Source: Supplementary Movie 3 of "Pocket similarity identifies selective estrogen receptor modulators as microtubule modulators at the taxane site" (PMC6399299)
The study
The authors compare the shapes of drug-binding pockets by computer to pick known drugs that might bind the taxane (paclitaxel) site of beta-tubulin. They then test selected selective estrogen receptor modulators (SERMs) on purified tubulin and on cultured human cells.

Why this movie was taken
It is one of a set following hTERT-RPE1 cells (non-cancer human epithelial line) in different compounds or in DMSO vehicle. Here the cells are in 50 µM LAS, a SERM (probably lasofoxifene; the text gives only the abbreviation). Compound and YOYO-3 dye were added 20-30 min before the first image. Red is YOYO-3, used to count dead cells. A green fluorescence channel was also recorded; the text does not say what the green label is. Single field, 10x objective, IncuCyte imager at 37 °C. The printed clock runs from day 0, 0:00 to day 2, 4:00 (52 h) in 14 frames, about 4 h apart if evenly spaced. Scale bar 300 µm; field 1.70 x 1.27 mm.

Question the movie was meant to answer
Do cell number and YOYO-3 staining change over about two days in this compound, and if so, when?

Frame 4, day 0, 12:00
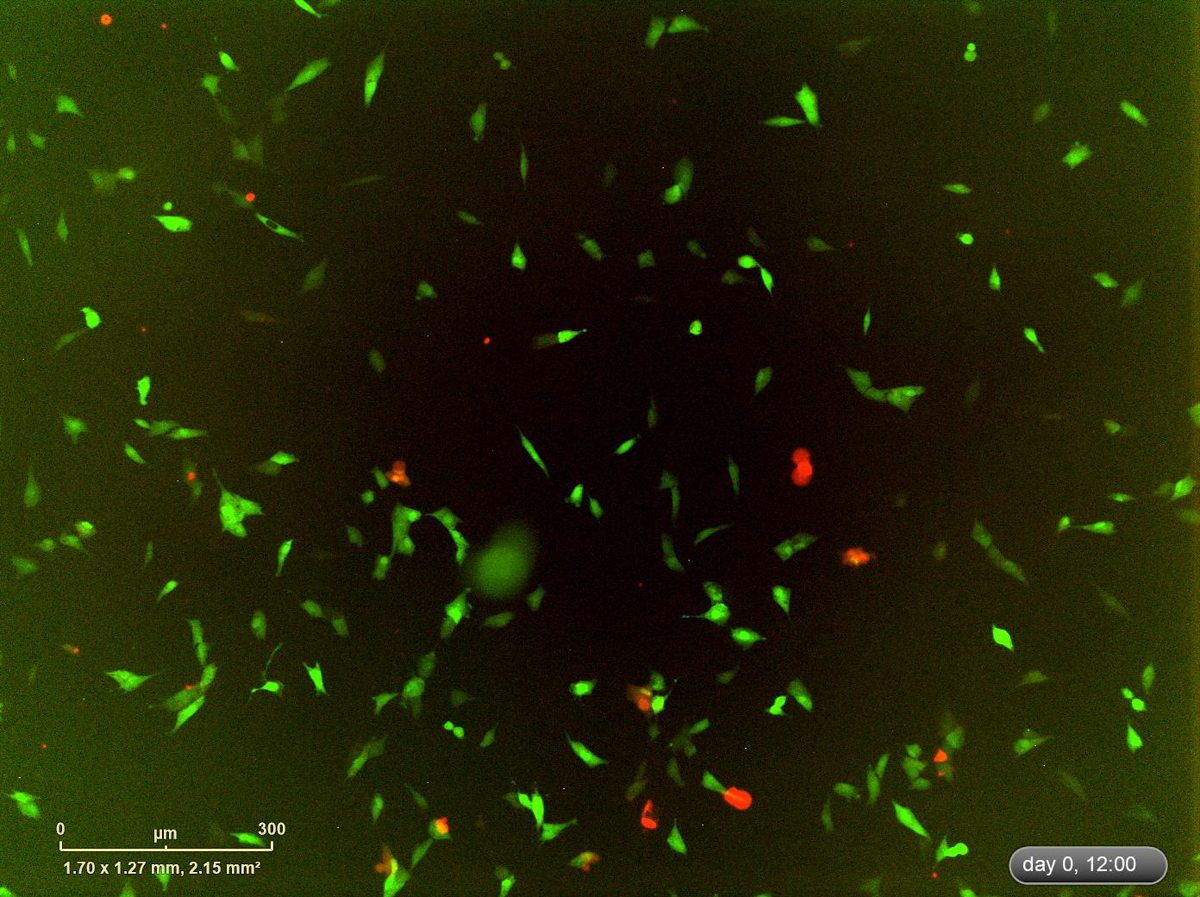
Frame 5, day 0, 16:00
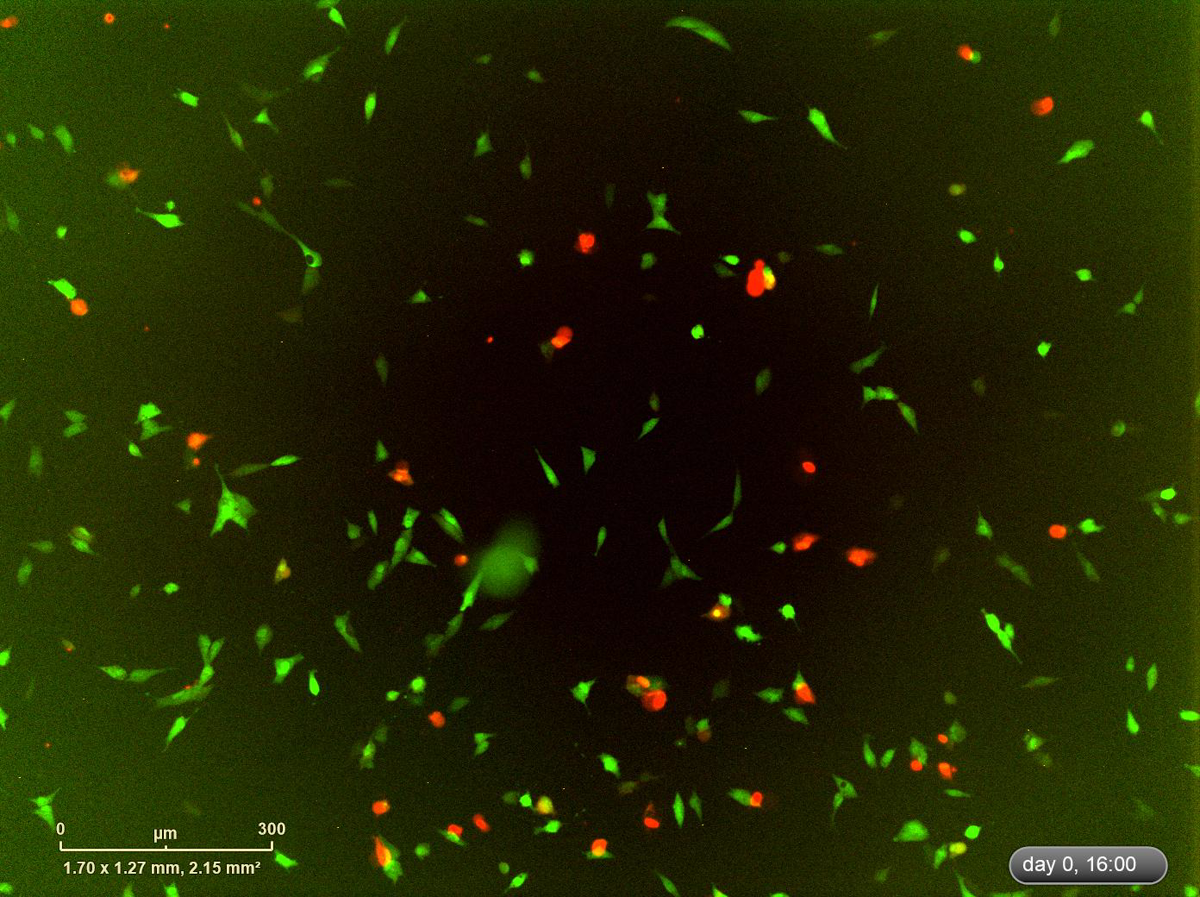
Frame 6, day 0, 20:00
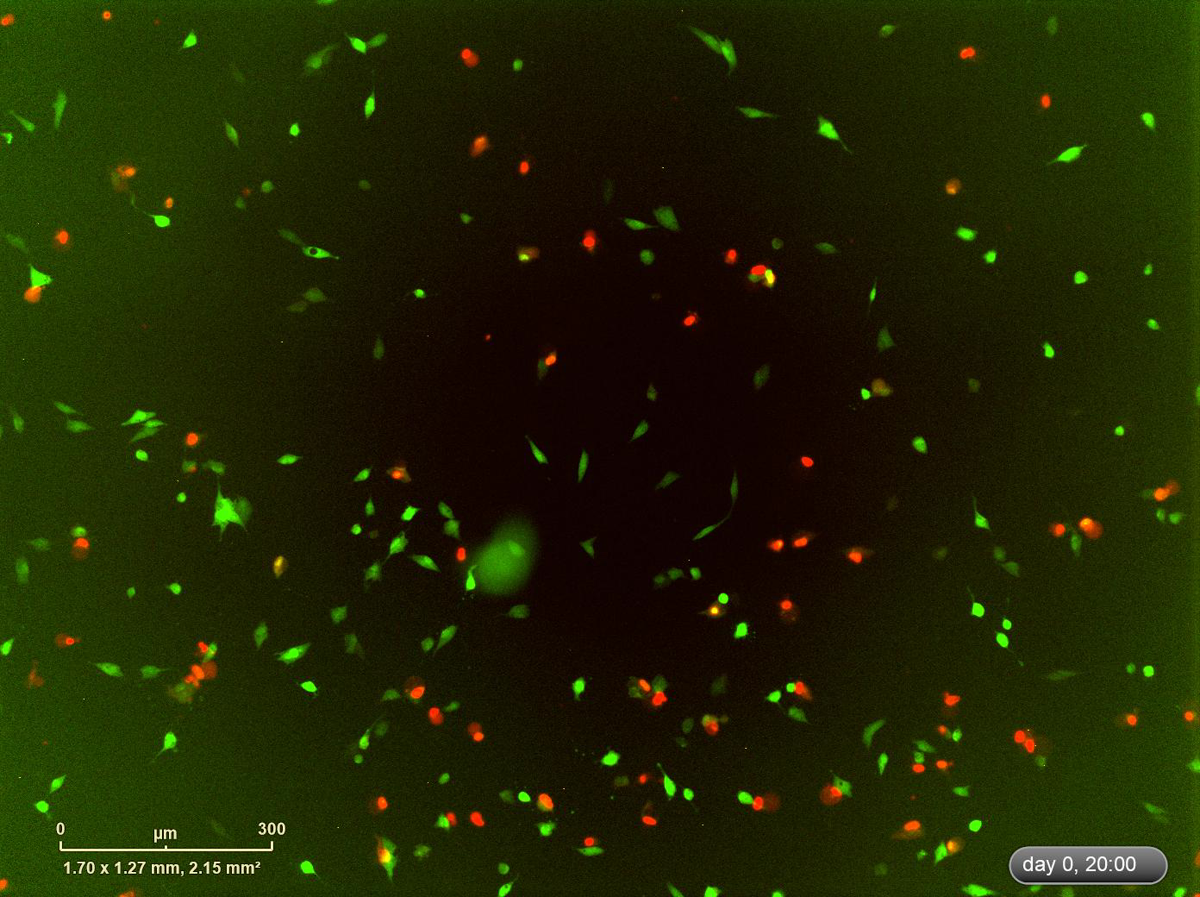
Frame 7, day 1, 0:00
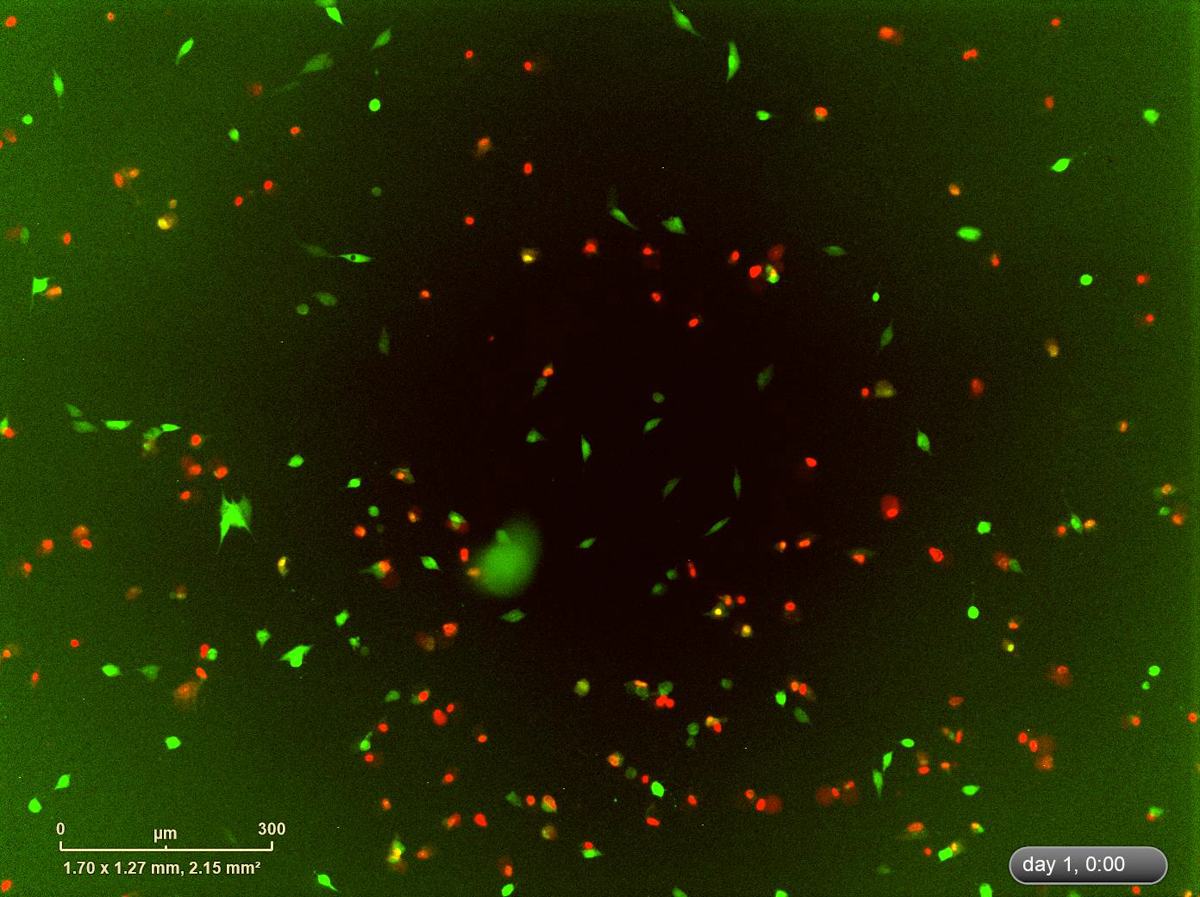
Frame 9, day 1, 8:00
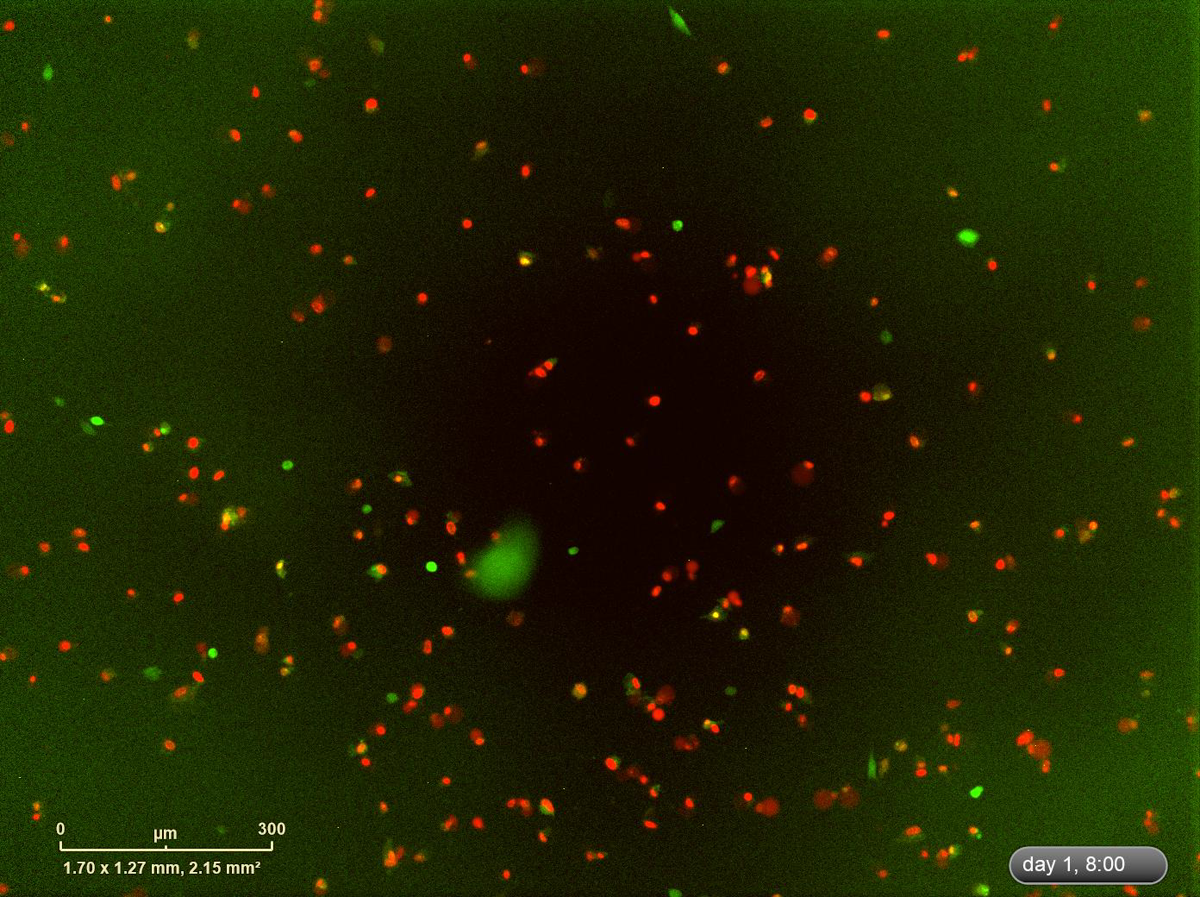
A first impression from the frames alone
Corpse age does not predict DNA loss: a cell dead by 12 h still holds stained DNA at 52 h, while later-dead neighbours fade. One cell is YOYO-3-positive by 12:00 and still has a stained centre inside an angular cell-body remnant at 52 h. A group below it becomes positive at about 20-28 h, turns into soft discs by day 1, 16:00, and is mostly faint by day 2, 0:00. If fading were only nuclease action or dye loss over time, the oldest corpse should fade first. The frames suggest at least two end states: a set corpse that keeps its shape and DNA, and a swelling corpse whose DNA disperses. The mode of death, or proteins retained on chromatin, may decide the outcome; that is inference. The fading corpses are also neighbours, so local conditions could contribute.

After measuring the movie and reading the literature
Same-age dead cells keep or lose DNA stain
Among 60 well-separated cells killed by one drug in a single well, 22 still held at least half of their DNA stain at the end while 33 that died over the same hours had lost most of it, so time since death alone does not decide when the stain is lost.

YOYO-3 lights a nucleus when the membrane fails. The reader saw one flat corpse, dead by 12 h, still stained at 52 h while later-dead neighbours faded. This is in the pixels. The early corpse is not untouched: about 70% of its wide-box red, including bleb and cytoplasm, went by 32 h before the small nucleus held steady. Of seven lower corpses, five nearly vanished.

One pair proves little. I tracked the field and kept corpses without close neighbours. Of 60 LAS corpses first stained by 24 h, 22 ended with at least half their stain, 33 with under 30%, and onset did not rank them (rho 0.015). Follow-up time is not the reason: at an equal 28 h after onset, 24 of 60 were above half and 30 under 30%; one mode is rejected at the end point (p=0.008). All 22 retained tracks follow one corpse by eye. Faded remnants stay in place while retained nuclei keep size, which argues against focus and drift.

The title overstates. Age matters: no isolated corpse halved at 4-8 h of age, faders halved at a median of 20 h, and age describes LAS fading better than clock time (291 against 309). So age is a clock with wide scatter. Nor are two end states proven: few corpses were at risk beyond 36 h, and the split appears in 0 of 2 other lethal movies, 5C6 and 5C7. The claim covers one LAS well only.

What sorts corpses is untested. Swelling, the reader's candidate, is weak in LAS though present in 5C7, and an angular set body is a minority feature of retainers. Green label left at 8 h goes with later stain in LAS (r 0.39 of 98; 0.38 of 60) but not in 5C6 or 5C7. Restricted nuclease access is my inference; no nuclease, caspase or re-stain test exists.

The paper plots counts and confluence and does not discuss fading. A practical point: detected red spots in LAS fell from 230 at 36 h to 147 at 52 h, so late counts may miss old deaths, though some corpses may detach.

PMC4047901 showed serum DNase I dividing late apoptotic cells into DNA-high and DNA-low groups, with some resistant. Heterogeneous loss is therefore known; equal-age divergence of tracked corpses over two days is a new case. DAPI re-staining and nuclease inhibition to 96 h would decide whether DNA is lost and whether retainers ever fade.

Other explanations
1. One population with variable lag and fast fade, no permanent second state: about 45%, not excluded. It predicts that the 22 retained would fade if watched longer. Fade crosses half in 1-3 frames, and 5C6/5C7 need no second class.
2. Age alone: rejected as sufficient for LAS onsets up to 24 h (60 corpses at equal age), but it is the better single time axis in LAS.
3. Common clock or medium effect: worse than age in LAS (309 against 291), no worse in isolated 5C6 (205 against 206) and 5C7 (68 against 69), and better there in less selected tracks. In LAS faders, later onset goes with younger age at fade (rho -0.46, p=0.001); right-censoring produces this sign, but so would a common late event.
4. Neighbours: no significant onset-adjusted clustering (0-50 px p=0.31, 50-100 px p=0.16) and no x or y trend. Local effects below this power remain possible.
5. Swelling decides (reader): weak in LAS (rho -0.15 to -0.26, all p>0.06); present in 5C7 (rho -0.43 to -0.51, p 0.015-0.043, n 22-23); not in 5C6. Two of the 22 retained swelled yet stayed above half.
6. Angular 'set' corpse: by eye only a minority of the 22 retained have a spread or angular green body; many are small round nuclei. So the reader's pairing of shape with fate is not general.
7. Tracking swaps: present in the unselected set; none seen in the 22.
8. Dye unbinding or per-corpse bleaching: cannot be excluded. Clipping hides moderate loss in bright nuclei, not near-total loss.

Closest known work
PMC4047901 (opened) is nearest: late apoptotic/secondary necrotic cells split into 7AAD-high and 7AAD-low by serum DNase I; some stay high after 5 h in serum; primary necrotic cells show no DNA degradation for up to 3 h. Same: dead cells of one culture divide into high and low DNA stain. Differs: flow cytometry, mainly Jurkat cells, human serum, hours; no single-corpse tracking; heat-inactivated fetal serum gave no degradation. Left as new: equal-age divergence of tracked adherent corpses over two days in one SERM well, and its association with retained green label.
PMC11294570 (opened at passages): review of extracellular DNase clearance of necrotic DNA; no per-corpse timing.
PMC4649531 (abstract only): caspase-dependent regulated necrosis with nucleosome release. 
PMC9959986 (abstract only): serum and nuclease digestion of artificial chromatin by time-lapse; not cells.

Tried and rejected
Age regression on all tracks (rho 0.40) mixed a younger-is-brighter effect with identity swaps; replaced by isolated tracks, fixed-age comparison and hazards. Spatial clustering not found. Swelling and halo weak in LAS, absent in 5C6, present in 5C7. Pre-death local green did not mark retainers (median 143 against 179 in faders). Green label did not predict in isolated 5C6 or 5C7 (r 0.04, 0.05; 0.04, 0.03). In 5C6 at 16-20 h age, earlier onset went with more stain (rho -0.34 and -0.29, p 0.016 and 0.041) and in 5C7 at 16 h the reverse (rho 0.45, p=0.023; all 25 still above half), so onset is not irrelevant everywhere. In 5C7 nuclear area rises near frames 7-8 whatever the onset, beside a 16 px plate jump at frame 7.

